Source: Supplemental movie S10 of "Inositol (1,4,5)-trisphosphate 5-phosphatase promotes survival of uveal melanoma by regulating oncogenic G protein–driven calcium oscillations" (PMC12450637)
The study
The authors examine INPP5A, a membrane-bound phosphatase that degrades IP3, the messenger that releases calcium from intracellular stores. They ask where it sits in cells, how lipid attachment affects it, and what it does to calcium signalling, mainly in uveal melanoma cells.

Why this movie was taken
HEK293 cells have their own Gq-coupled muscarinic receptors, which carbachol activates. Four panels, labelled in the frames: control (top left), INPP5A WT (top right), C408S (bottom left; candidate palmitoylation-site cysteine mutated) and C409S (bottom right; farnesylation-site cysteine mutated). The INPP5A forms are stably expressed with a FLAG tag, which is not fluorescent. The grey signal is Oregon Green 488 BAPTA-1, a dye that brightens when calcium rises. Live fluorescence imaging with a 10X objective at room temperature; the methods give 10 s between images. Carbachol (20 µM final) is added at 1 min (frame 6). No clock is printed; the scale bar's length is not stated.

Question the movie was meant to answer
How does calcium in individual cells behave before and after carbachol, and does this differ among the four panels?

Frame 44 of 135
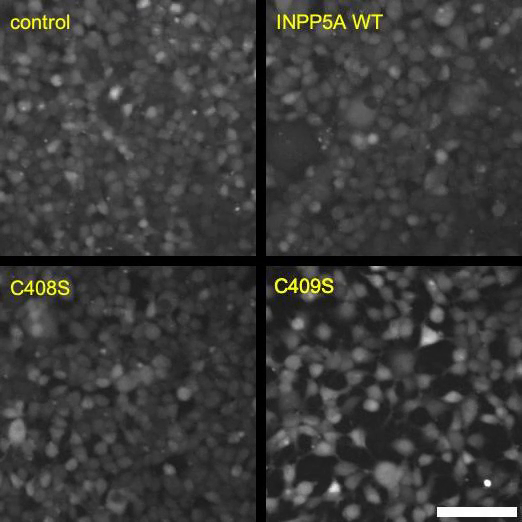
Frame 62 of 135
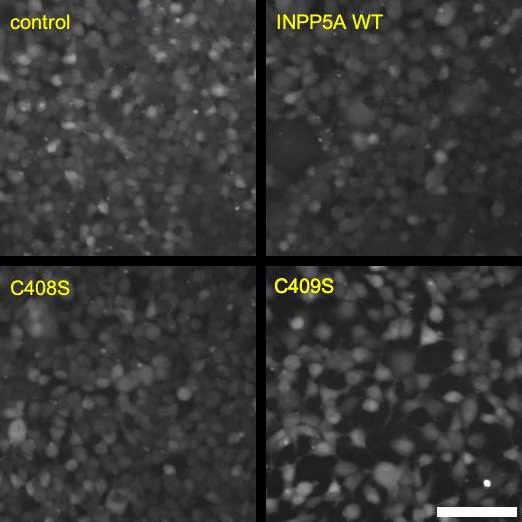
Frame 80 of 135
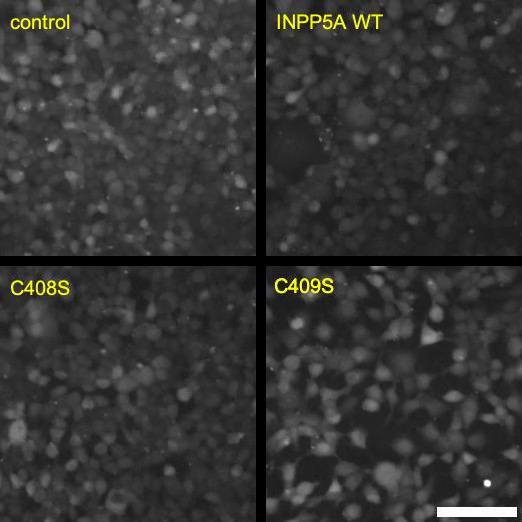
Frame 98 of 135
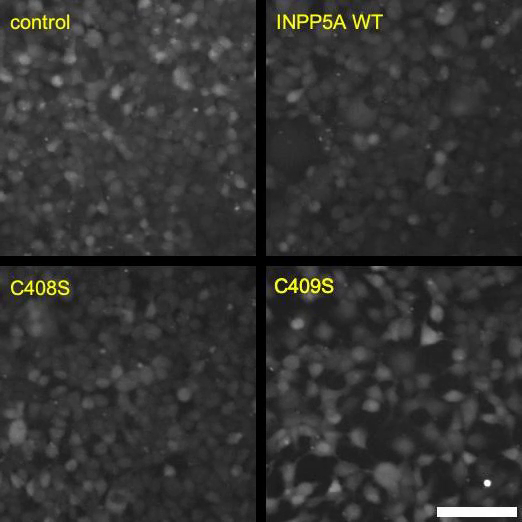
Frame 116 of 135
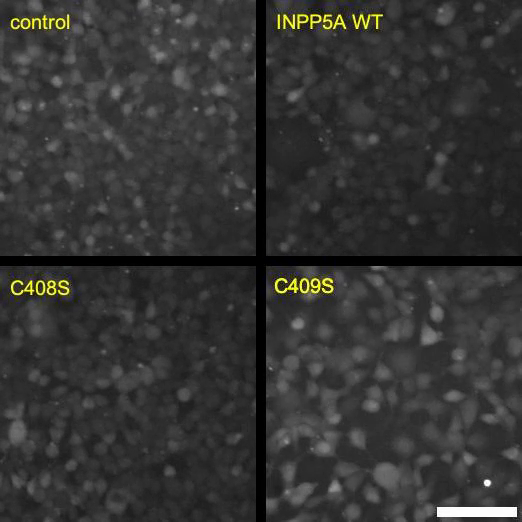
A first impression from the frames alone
C409S cells fire early and nearly together, then mostly fall silent, while control cells start later and keep oscillating. Frames: about 60% of C409S cells rise within frames 30-33. Only about a quarter still spike by frames 45-62, and a few after that. Control starts near frame 41, and about three quarters of its cells then fire repeatedly. A simple loss of the INPP5A brake should look like control, but C409S has a different time course. Knowledge: calcium oscillations need IP3 to stay in a working range, so the decay of IP3 shapes how long they last. Inference: non-farnesylated enzyme left in the cytosol might allow the first IP3 burst at the membrane but remove IP3 that spreads inward, shortening the response. Sparse growth, faster agonist delivery, receptor loss or dye fading could give the same pattern.

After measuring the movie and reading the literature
Brief shared calcium burst versus long-lasting control rhythm
After the same drug was added, 70 of 104 cells carrying an INPP5A that cannot attach to membranes flashed within 30 seconds of each other and most then went quiet, while ordinary cells started about two minutes later and kept flashing; with one dish of each, the cause is untested.

No repeat dish, IP3 reading, agonist reading or catalytically dead C409S exists here, so what follows is a confirmed pattern in one field per condition with an untested cause.

HEK293 cells answer carbachol through their own Gq-coupled receptors by making IP3, which releases calcium in spikes; INPP5A destroys IP3. The file holds about 90 images in 135 frames, so I counted images. In the C409S field 70 of 104 cells first peak within three images, frames 30-33. Control starts in number at frame 41, with a median first peak about 110 s after C409S. Aligned to each cell's own first peak, 27 of 81 C409S cells are active 20-40 images later, against 135 of 159 control cells. The gap remains without local background subtraction (26/85 against 144/164) and in cells matched for neighbours (10/43 against 39/47), brightness or first-peak size. Pasted full-size spikes are almost always recovered from the silent period, half-size ones about three times in four, smaller ones about half the time. WT and C408S fields are nearly silent.

Why is open. Carbachol was added by hand without flow, at a dose below the reported half-maximal one, and both fields react 2-3.5 min late. Delivery may well set the onset: control onset shows a modest gradient across the field. I first thought a strong early pulse also explained the short train, but in control the earliest and strongest cells last longest, and the paper's controls oscillate at 200 µM. That leaves the state of the line or dish, by elimination, or residual enzyme. The paper's own dose data lend residual enzyme some support: C409S inhibits strongly at 2 µM and hardly at 20 µM, so it may sit near a raised threshold. Against it, the mutant lies mostly in the nucleus, and faster IP3 removal should not bring the response forward.

The paper reports the escape of C409S as cells with multiple transients (Fig 6D); I found no HEK293 trace or timing there. This field has 47-63% multi-peak cells, depending on threshold, where the plot implies about 90%, though my cell selection may differ. Fading trains are known when PIP2 resupply fails. What is left is modest: a yes/no count can treat C409S as control-like while its time course is not, in this dish. Perfused agonist on several dishes and clones, with a catalytically dead C409S, would decide.

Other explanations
1. Residual action of unanchored enzyme on IP3, the first reader's idea, about 25%. For: C409S keeps about 85% of WT inhibition at 2 µM but under 10% at 20 µM (Fig 6D), so the line has a raised threshold and could fall silent as drive declines; intervals lengthen; stronger responders last longer, as a threshold predicts; silence persists at matched density and brightness. Against: Fig 3D-G puts C409S in the nucleoplasm with little in the cytosol; more IP3 removal does not predict the earlier onset; no IP3 or expression measurement.
2. Growth density alone, about 5%. For: the C409S field is sparser, with gaps. Against: at 5-7 neighbours 10/43 against 39/47 stay active; within C409S spike number does not follow neighbour count (rho -0.09), though the neighbour bins are uneven (15/34, 10/43, 2/4). A dish-wide culture effect remains possible.
3. Fading, focus, saturation or compression as the main cause, about 5%. For: cell brightness falls from 118 to 80 (C409S) and 93 to 65 (control); late haze in C409S; a step at frame 29 also changes the static label and separators, so it is at least partly encoding. Late peaks below half size could be missed. Against: paste-in recovery; similar fading in control, whose peaks shrink from 13 to 6 grey levels and are still counted; C409S rises are local to cells with dark areas unchanged.
The remaining 5% is left for causes not listed.

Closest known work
Nearest opened: PMC12450637 (source): same cells, mutants and drug; reports the fraction of cells with multiple transients. Left as new: the early, near-simultaneous onset and the short train in this one C409S field.
PMC4705955 (opened at run-down passages): leukotriene-evoked oscillations fade within minutes when PIP2 resupply or Ca2+ entry is blocked; same kind of fading train, other cells and receptor, no INPP5A.
PMC5702060 (opened at carbachol passages): HEK293 endogenous M3 receptors, population EC50 about 40 µM, most cells respond at 10 µM; no INPP5A.
PMC10965444 (opened at keywords, little returned): INPP5A loss in GNAQ/11 melanoma; no C409S time course seen.
From memory only, not found by search: De Smedt and colleagues, 1997, CHO cells, ATP oscillations lost with the farnesylated 5-phosphatase and kept with the non-farnesylatable mutant.

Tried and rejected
A strong early agonist pulse as the reason for the short train: weakened by its own test, since early and strong control cells last longer. Fading as main cause: paste-in test. Sparse growth alone: neighbour-matched comparison. Local-mean subtraction creating the silence: 26/85 against 144/164 without it; the within-C409S link between onset and spike number did not survive that change (rho -0.59 to -0.14) and is not used. Late start leaving less time to watch: aligned to own onset. The frame-29 step as an injection mark: the static label also changes. Fractional dF/F threshold: too many false events in WT. Correction to my first version: its sparse and dense thirds were split by local brightness, not neighbour count; the neighbour bins of a check replace them.

